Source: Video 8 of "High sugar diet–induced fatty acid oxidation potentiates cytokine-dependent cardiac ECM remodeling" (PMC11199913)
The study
The authors rear adult Drosophila on a normal diet (0.15 M sucrose) or a high-sugar diet (1 M sucrose) and study how diet and metabolism in the pericardial cells, which flank the heart, relate to the heart's extracellular matrix and function.

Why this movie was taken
It is one of four heart recordings made for comparison (Videos 6 and 7: driver-only controls on normal and high-sugar diet; Video 9: whd knockout, high-sugar diet). Here flies on high-sugar diet carry dot-Gal4, UAS-whd dsRNA and tub-Gal80ts, so that whd, which codes for a rate-limiting enzyme of fatty acid oxidation, is knocked down in adult pericardial cells. The second chamber of the cardiac tube of a semi-intact adult female is filmed in bright-field, 20x water immersion; there is no fluorescent marker. Neighbouring pericardial cells and fat were removed to expose the tube. Single greyscale panel inside a black border; no structures are labelled. Captured at 100 fps for 10 s, played in real time; this file has fewer frames. Scale not stated.

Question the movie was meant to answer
How do the walls of the heart tube move over time in these flies, and with what rhythm?

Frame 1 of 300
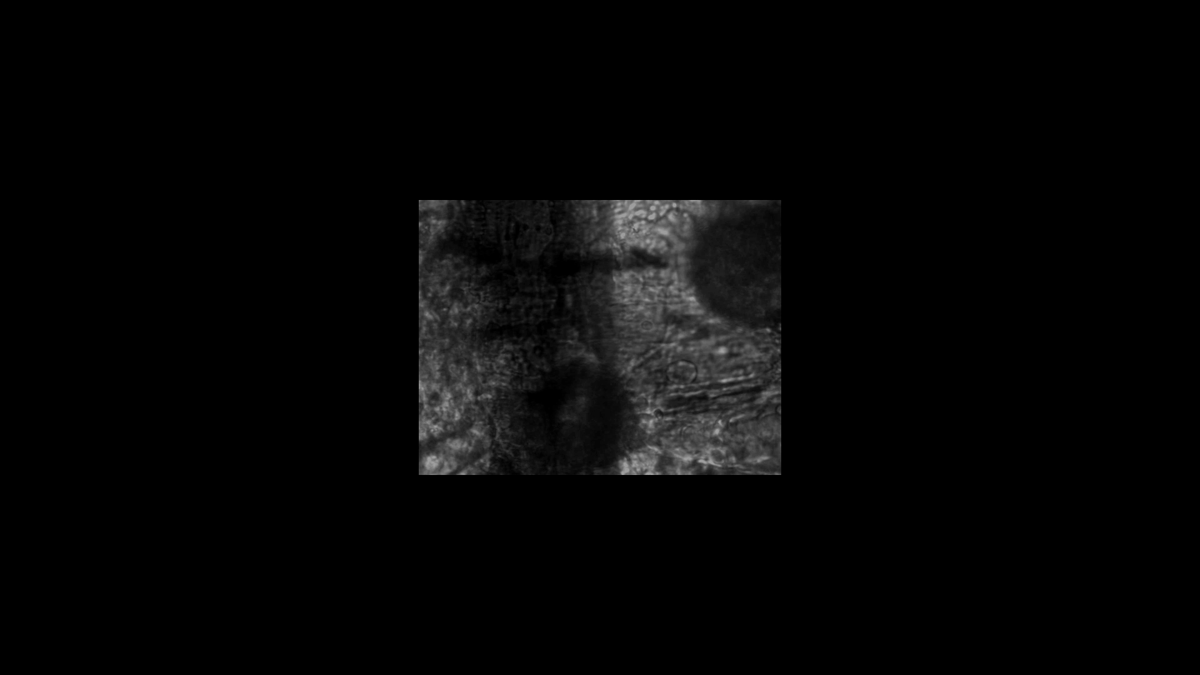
The fly heart is a contractile tube that pumps hemolymph along the dorsal midline of the abdomen. In other work, striated muscle cells wind helically around its lumen and a layer of ventral longitudinal muscle lies beneath it (PMC10822924). Systole narrows the tube; relaxation, helped by the pull of alary muscles and matrix, reopens it in diastole. The beat is known to be myogenic, so it can continue in a semi-intact preparation. Pericardial cells, nephrocytes that filter hemolymph, lie alongside and can influence the heart's matrix.

Here those neighbours, not the cardiomyocytes, are the intended target: adult whd knockdown should limit fatty acid entry into their mitochondria while the fly faces a high-sugar load. Any change in beating would therefore probably be indirect, through matrix or secreted signals, and needs the control movies to interpret.

The tube probably runs at right angles to the shaded band, which fits the pigmented stripe of a tergite crossing the body. The long fibres and finely striated sheet that extend from the band are probably ventral longitudinal muscle lying along the heart. The large dark mass beside them may be leftover tissue or pigment. One still cannot show whether the chamber is contracted or relaxed; wall movement must establish phase and rhythm.

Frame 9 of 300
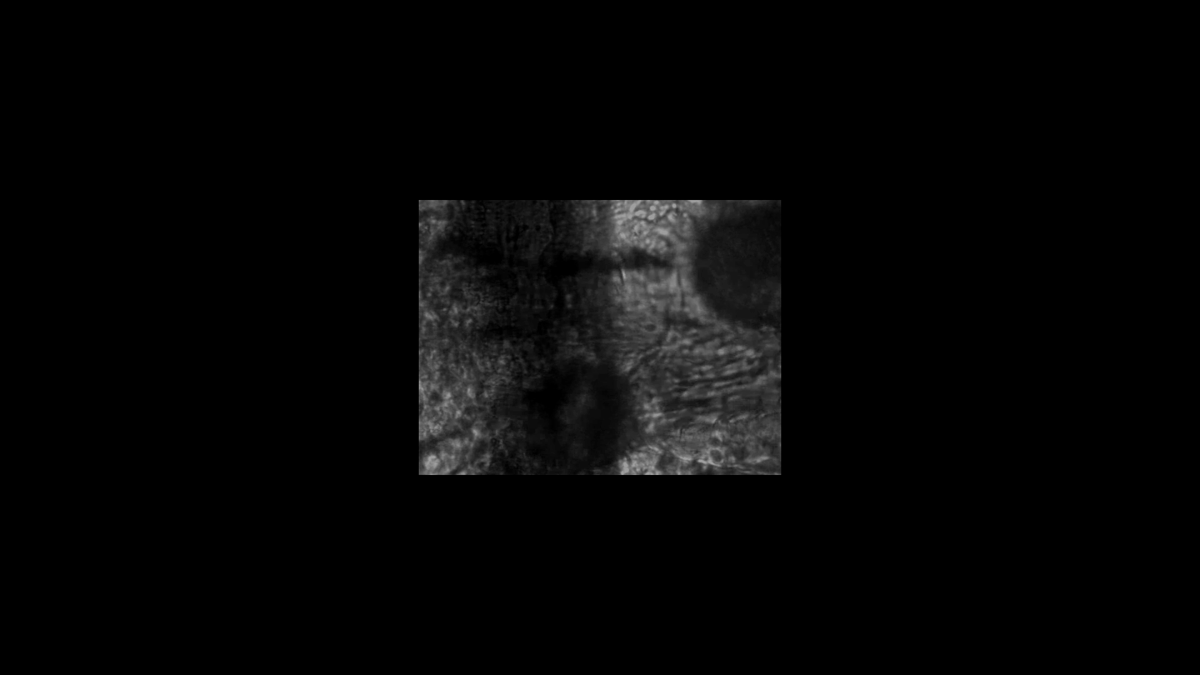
The heart rests for about a quarter of a second, then begins to contract abruptly within one frame interval, roughly 33 ms. Such speed after stillness fits the start of a systole: an action potential spreads through coupled cardiomyocytes, calcium rises and the fibres wound around the tube shorten together. A single step cannot exclude a body-wall twitch or a focus jump; a repeat would favour a heartbeat.

The pigmented stripe crossing the heart stays nearly in place, while the long fibres along the tube are rearranged into finer, more closely spaced strands and the round body among them drops out of focus. The large dark mass beside the tube is drawn a short way lengthwise, away from the stripe. The movement is therefore concentrated in the tube and what is attached to it.

Two short lines running across the tube now appear near one margin of the striated sheet. They are probably the first folds in the heart wall as it starts to be pulled in, but the margin is not yet displaced enough to read a diameter.

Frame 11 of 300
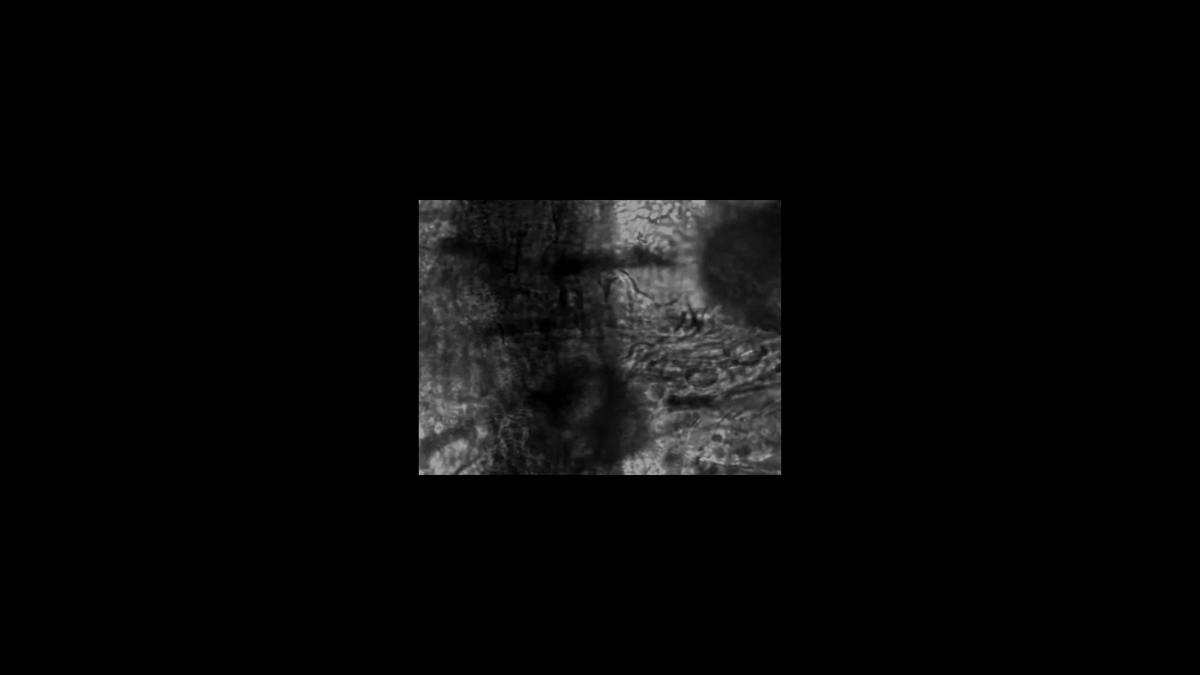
The heart is narrowing: within 67 ms of onset, one wall pulls inward toward the tube's midline. The margin of the striated sheet, which had reached a short dark bar beside it, draws away as a sharply curved fold and leaves smooth, brighter background behind. Near the fold, the margin has travelled roughly a quarter of the tube's apparent resting width. Most of the retraction is already present 33 ms after onset, as expected when muscle force rises quickly.

The long fibres along the tube crumple and a cluster of dark creases forms by the retracted wall, probably because longitudinal muscle and membrane go slack as the chamber shrinks around them. An oval body among the fibres comes into focus; it may be the round body seen at rest, carried along the tube.

By frame 11 the pigmented stripe has shifted only slightly, much less than the wall, so this is local contraction with a small whole-preparation tug added. The opposite wall is less clear, so I can follow one side of the systole better than the full diameter.

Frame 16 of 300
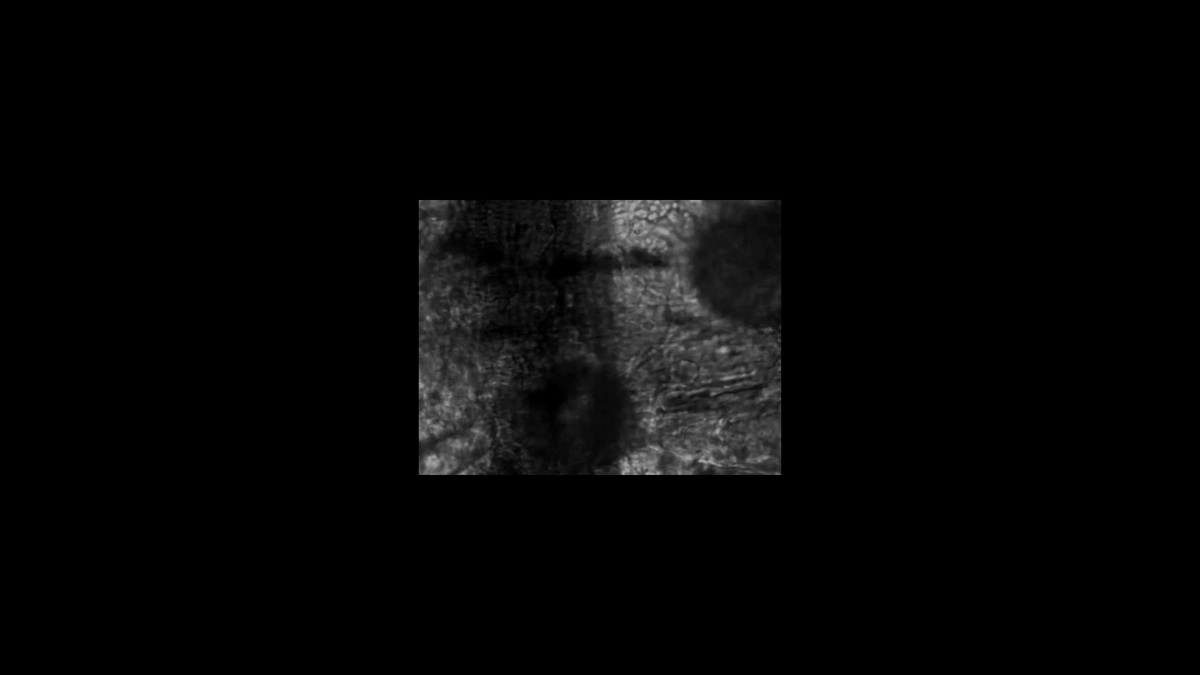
The heart reaches full contraction at about frame 12, 100 ms after onset, then relaxes. From 13 to 16 the retracted wall moves back out across the bright background, the fold shrinks to short lines and disappears, and the striated sheet again reaches the dark bar. The crumpled longitudinal fibres draw out straight, and by frame 16 the round body is back in focus among them.

This return to the resting arrangement favours systole followed by diastole over a lasting focus jump. Calcium is probably being pumped back into the sarcoplasmic reticulum, letting myofibrils lengthen while stretched matrix and alary fibres pull the wall outward. The return is more gradual than the onset, as expected for passive recoil. The dark mass beside the tube and, much less, the pigmented stripe slide back lengthwise, so attached tissue recoils with the heart.

The strong deformation lasts roughly 0.2 s, though relaxation is not yet complete. One beat gives no rhythm, and only one wall has been followed clearly.

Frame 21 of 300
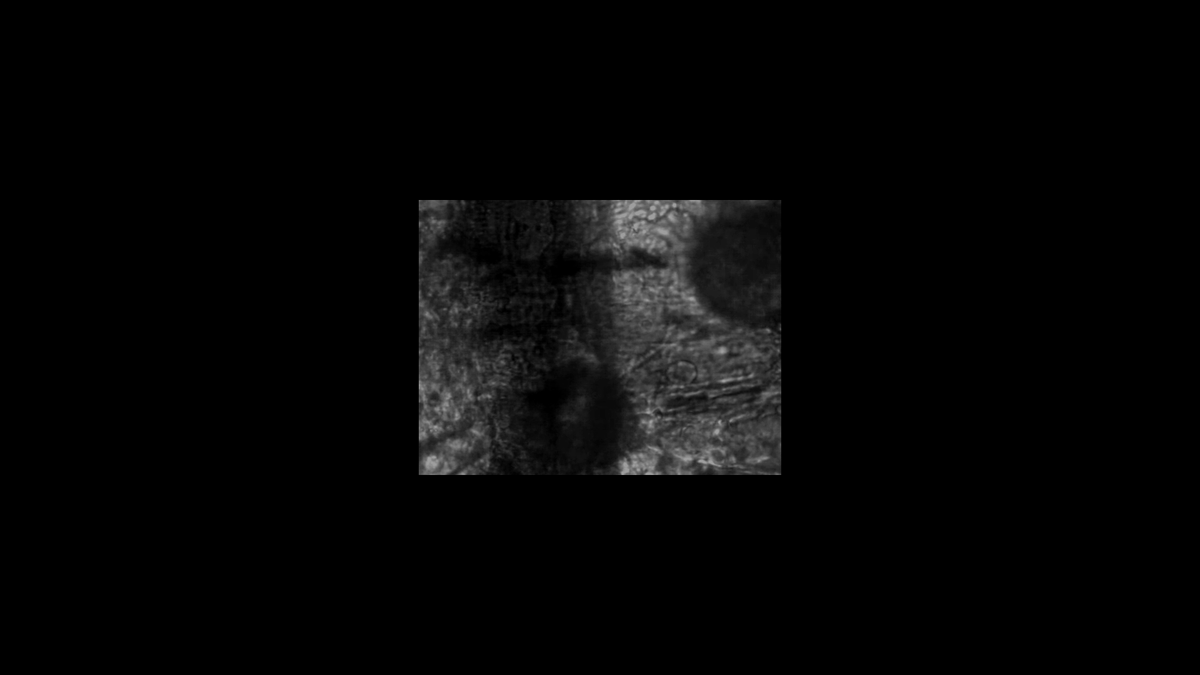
The heart is finishing its relaxation and settling into diastole. The two sides of the tube creep apart by the last two or three percent of its width, and most of this comes in the first 100 ms. The fine striations of the sheet flatten into lines running along the tube, a fibre beside it becomes straight and continuous, and the round body sharpens as it returns to focus. By frames 19 to 21 almost nothing moves, as expected when cross-bridge force has decayed and elastic matrix and attached fibres have pulled the tissue back to its resting balance.

Recovery therefore extends to about 0.33 s after onset; this total includes recoil and is longer than the systole itself.

The round body and fibres also slide along the tube toward the pigmented stripe, which itself moves less. The heart therefore shortens or is pulled lengthwise in systole as well as narrowing, and both motions are undone together. The next onset will give the first beat-to-beat interval.

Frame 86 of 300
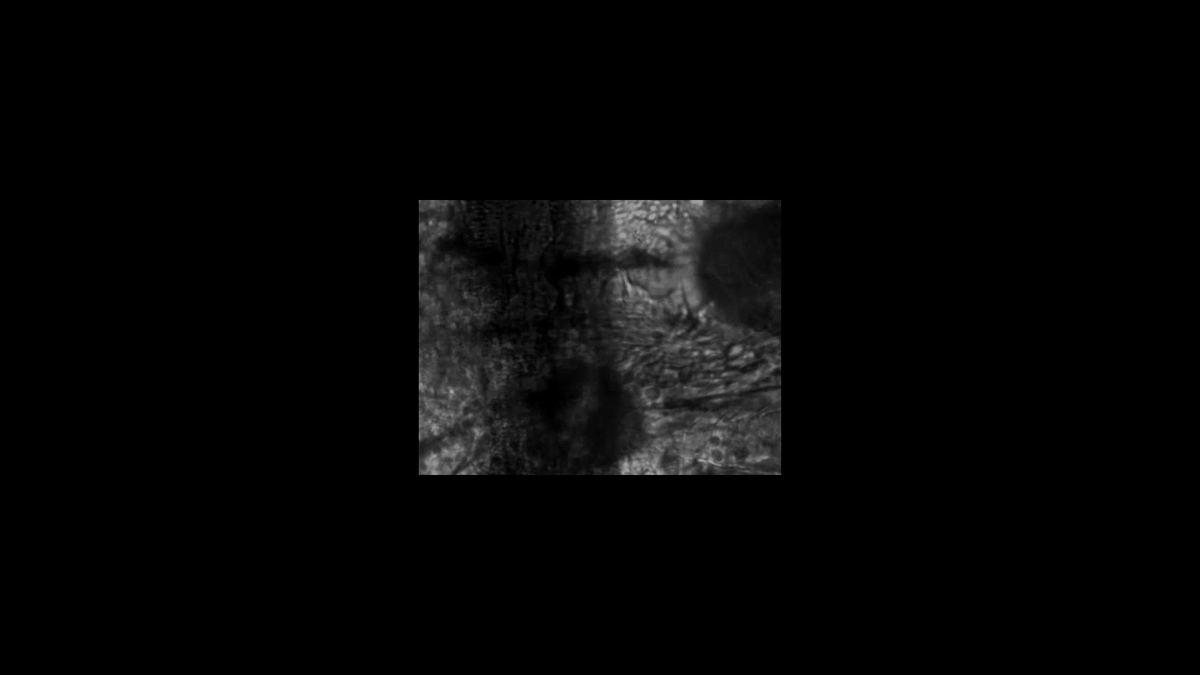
The heart is beating repeatedly: since frame 21 it has begun four more contractions, near frames 27, 46, 64 and 85. In the clearest of them the wall folds inward at 65 to 66, the long fibres crumple and stay so through 69, and the fold unwinds mostly between 70 and 73. The tube then rests before the next onset at 85. Recurrence of the same wall movement excludes an isolated twitch or focus jump, and fits myogenic pacing of coupled cardiomyocytes.

With the first onset at frame 9, the intervals are about 0.60, 0.63, 0.60 and 0.70 s, or roughly 1.6 beats per second. The contraction that starts at 64 is held about 0.1 s longer than the three before it, and the interval after it is the longest, so rhythm may follow how long each systole lasts.

The round body and straight fibres return almost exactly to their frame-21 arrangement, so the tissue recoils elastically without visible drift. At frame 86 the wall has already left its resting place, one frame after onset. Any whd effect cannot be judged from one fly.

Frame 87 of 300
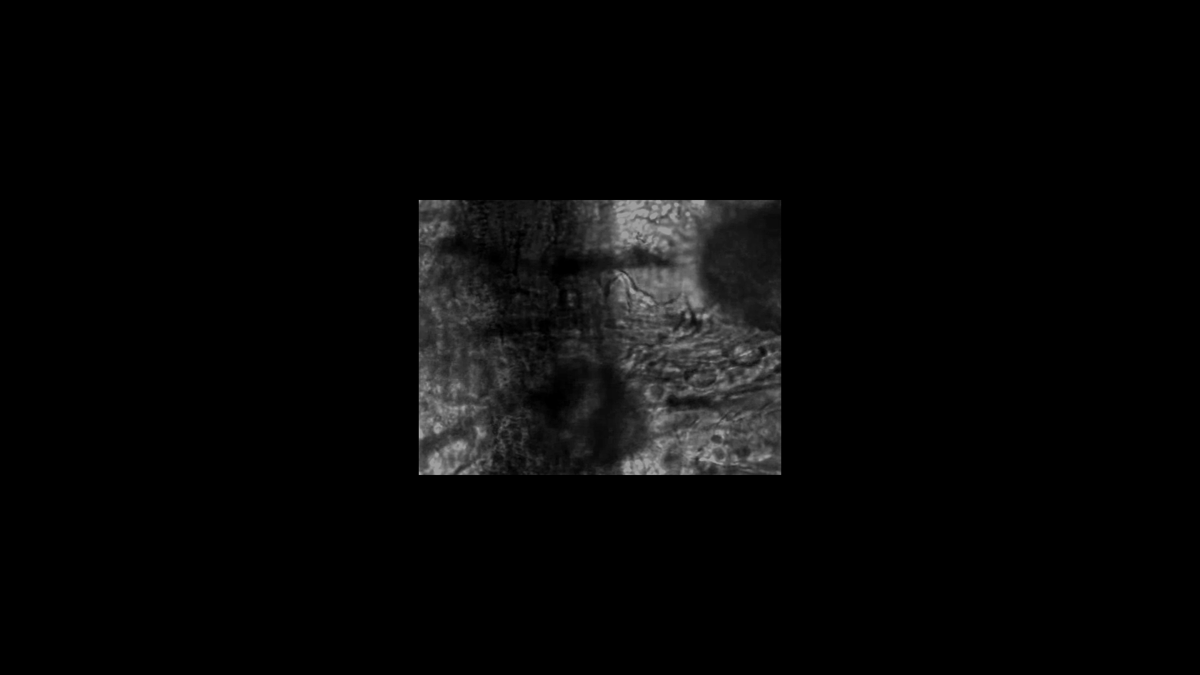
The heart drives deeper into systole two frames after its onset at 85. The wall margin, already drawn away from the dark bar at 86, now stands out as a sharply outlined curved fold further toward the midline, with clear background behind it. The long fibres crowd and crumple, and two oval bodies come into focus among them. Calcium-activated myofibrils are probably still shortening together, while attached tissue buckles and is lifted or lowered through the focal plane. The dark mass beside the tube is drawn lengthwise away from the stripe; the stripe itself moves much less, so the motion belongs mainly to the heart and what is tied to it.

Frames 85, 86 and 87 repeat the order seen at 9, 10 and 11: short lines, a retracted margin, then a full fold with oval bodies. Such a repeatable sequence suggests the same coupled cells contract in much the same way each time. Matching 9 to 85 gives 2.5 s for four cycles, a mean of about 0.63 s.

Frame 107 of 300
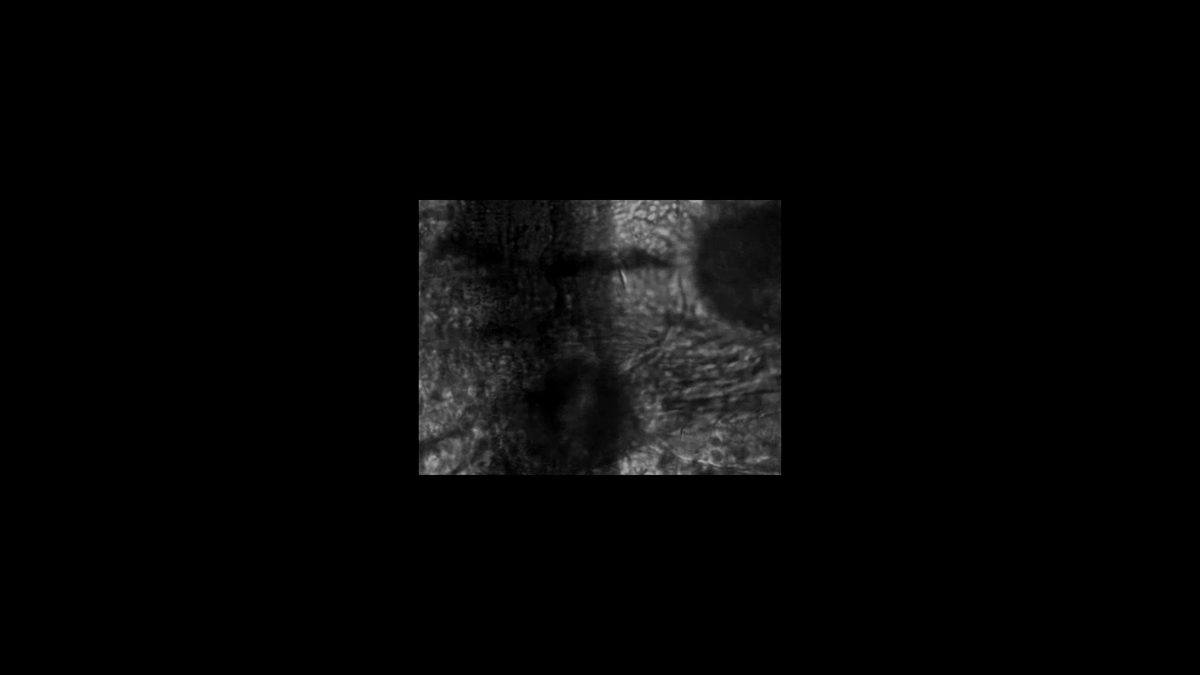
The heart completes a full beat and starts another. The wall stays folded inward through 91, with creases and fibres more crowded than at 87, so cardiomyocyte force is still holding the chamber narrow. By 93 the fold has shrunk to short lines; by 94 the sheet again reaches the dark bar, and from 94 to 97 the two sides of the tube move apart while the round body and fibres slide back lengthwise. Onset to near-rest takes about 0.4 s, longer than in the first beat because contraction was held longer. The tissue then barely moves until 105, a diastolic rest of roughly 0.2 s in which the pacemaking cells are probably depolarising toward threshold.

At 107 the short lines return and the round body disappears, as at frames 9 and 85, so systole is beginning again. The interval from 85 to 107 is about 0.73 s, or 1.4 beats per second, longer than the 0.60 to 0.63 s of the first three intervals. The rhythm is therefore modestly variable.

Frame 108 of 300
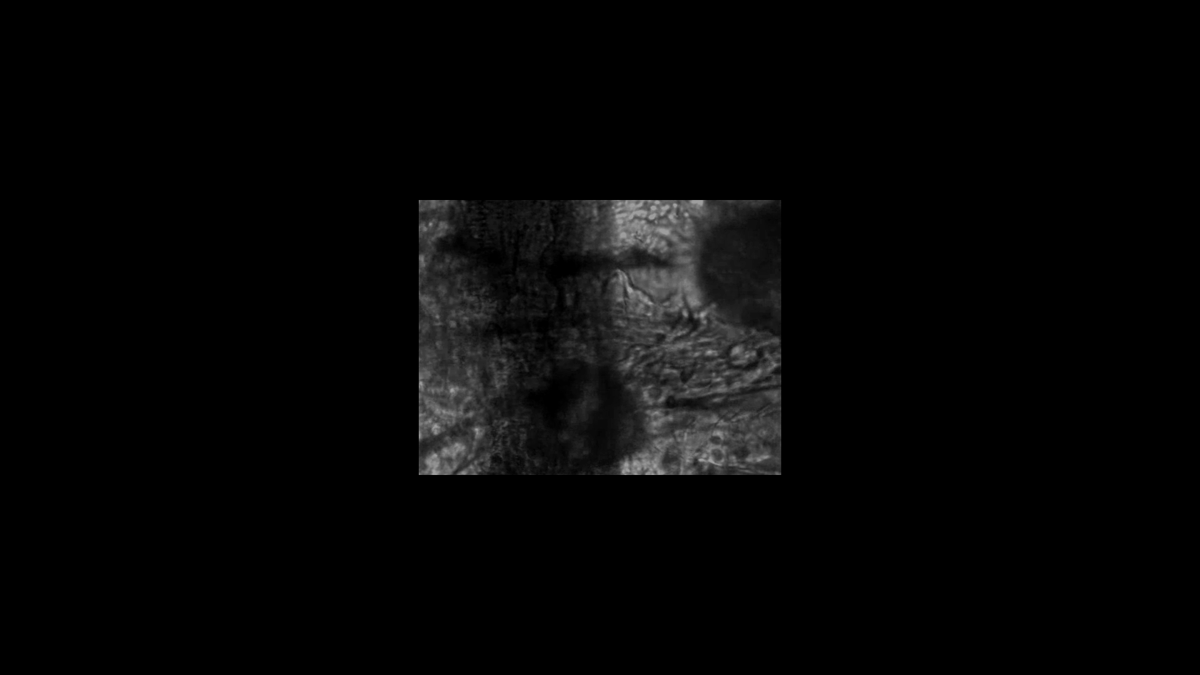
The heart carries its new contraction into the fast part of systole, and the wall pulls inward within one 33 ms interval. The short lines of frame 107 give way to a peaked, curved fold as the margin of the striated sheet leaves the dark bar, and smooth background opens behind it. The strands along the tube crumple and an oval body comes into focus among them. Cardiomyocytes are probably shortening almost together, slackening longitudinal fibres while lifting or lowering other tissue through focus. A long dark fibre on the opposite side of the tube stays straight for now, so that side seems to move later or less.

Frame 108 repeats frames 10 and 86, one frame after onset in each case. The order of events is thus the same in at least three beats, and matching 86 to 108 again gives about 0.73 s between the last two contractions.

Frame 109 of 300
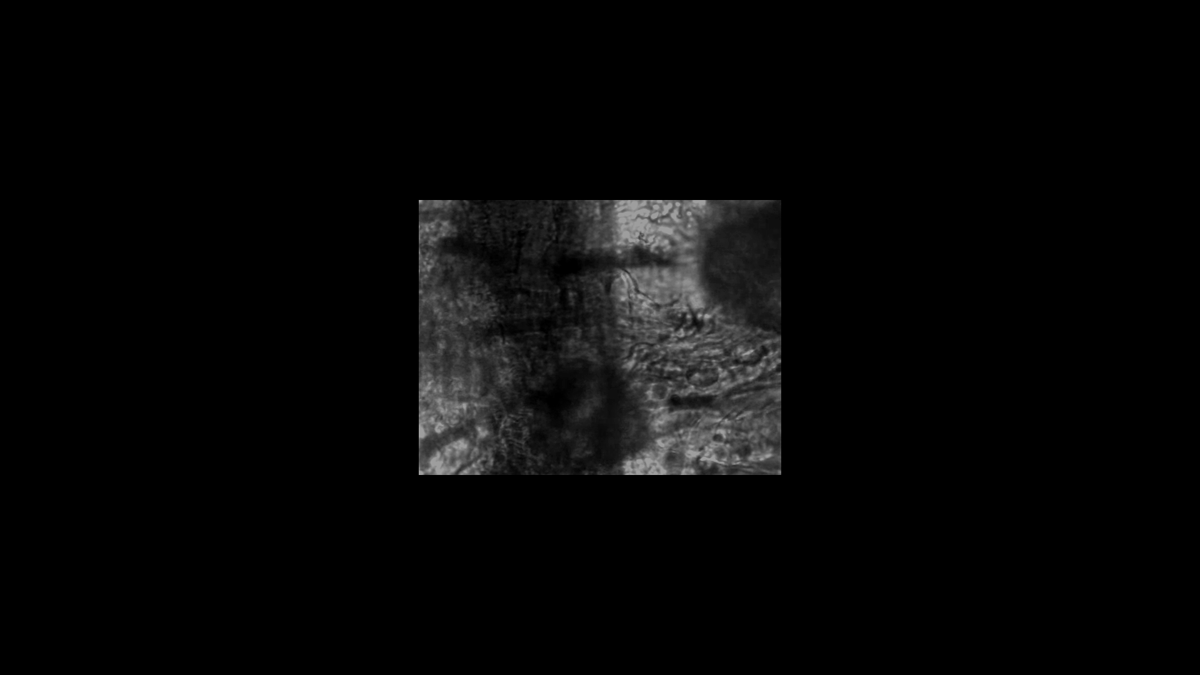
The heart is close to full contraction about 67 ms after onset. The retracted wall holds its curved fold well inside its resting place, and on the opposite side the long dark fibre begins to bend toward the midline beyond a short, thick bar, so both sides now seem to take part in narrowing.

The remaining step is largely lengthwise and shared: the fold, the dark mass beside the tube and, a little, the pigmented stripe all shift a short distance the same way along the tube. The contracting heart is probably tugging the body wall to which its matrix and alary muscles are attached, so this part cannot be read as narrowing.

An oval body becomes fully outlined among the strands and the dark creases sharpen, as if contraction is still carrying tissue through focus. Faint lines also appear within the shaded band, running along the tube, and are probably longitudinal fibres continuing across the stripe. Frame 109 resembles frame 11, again supporting a repeatable sequence.

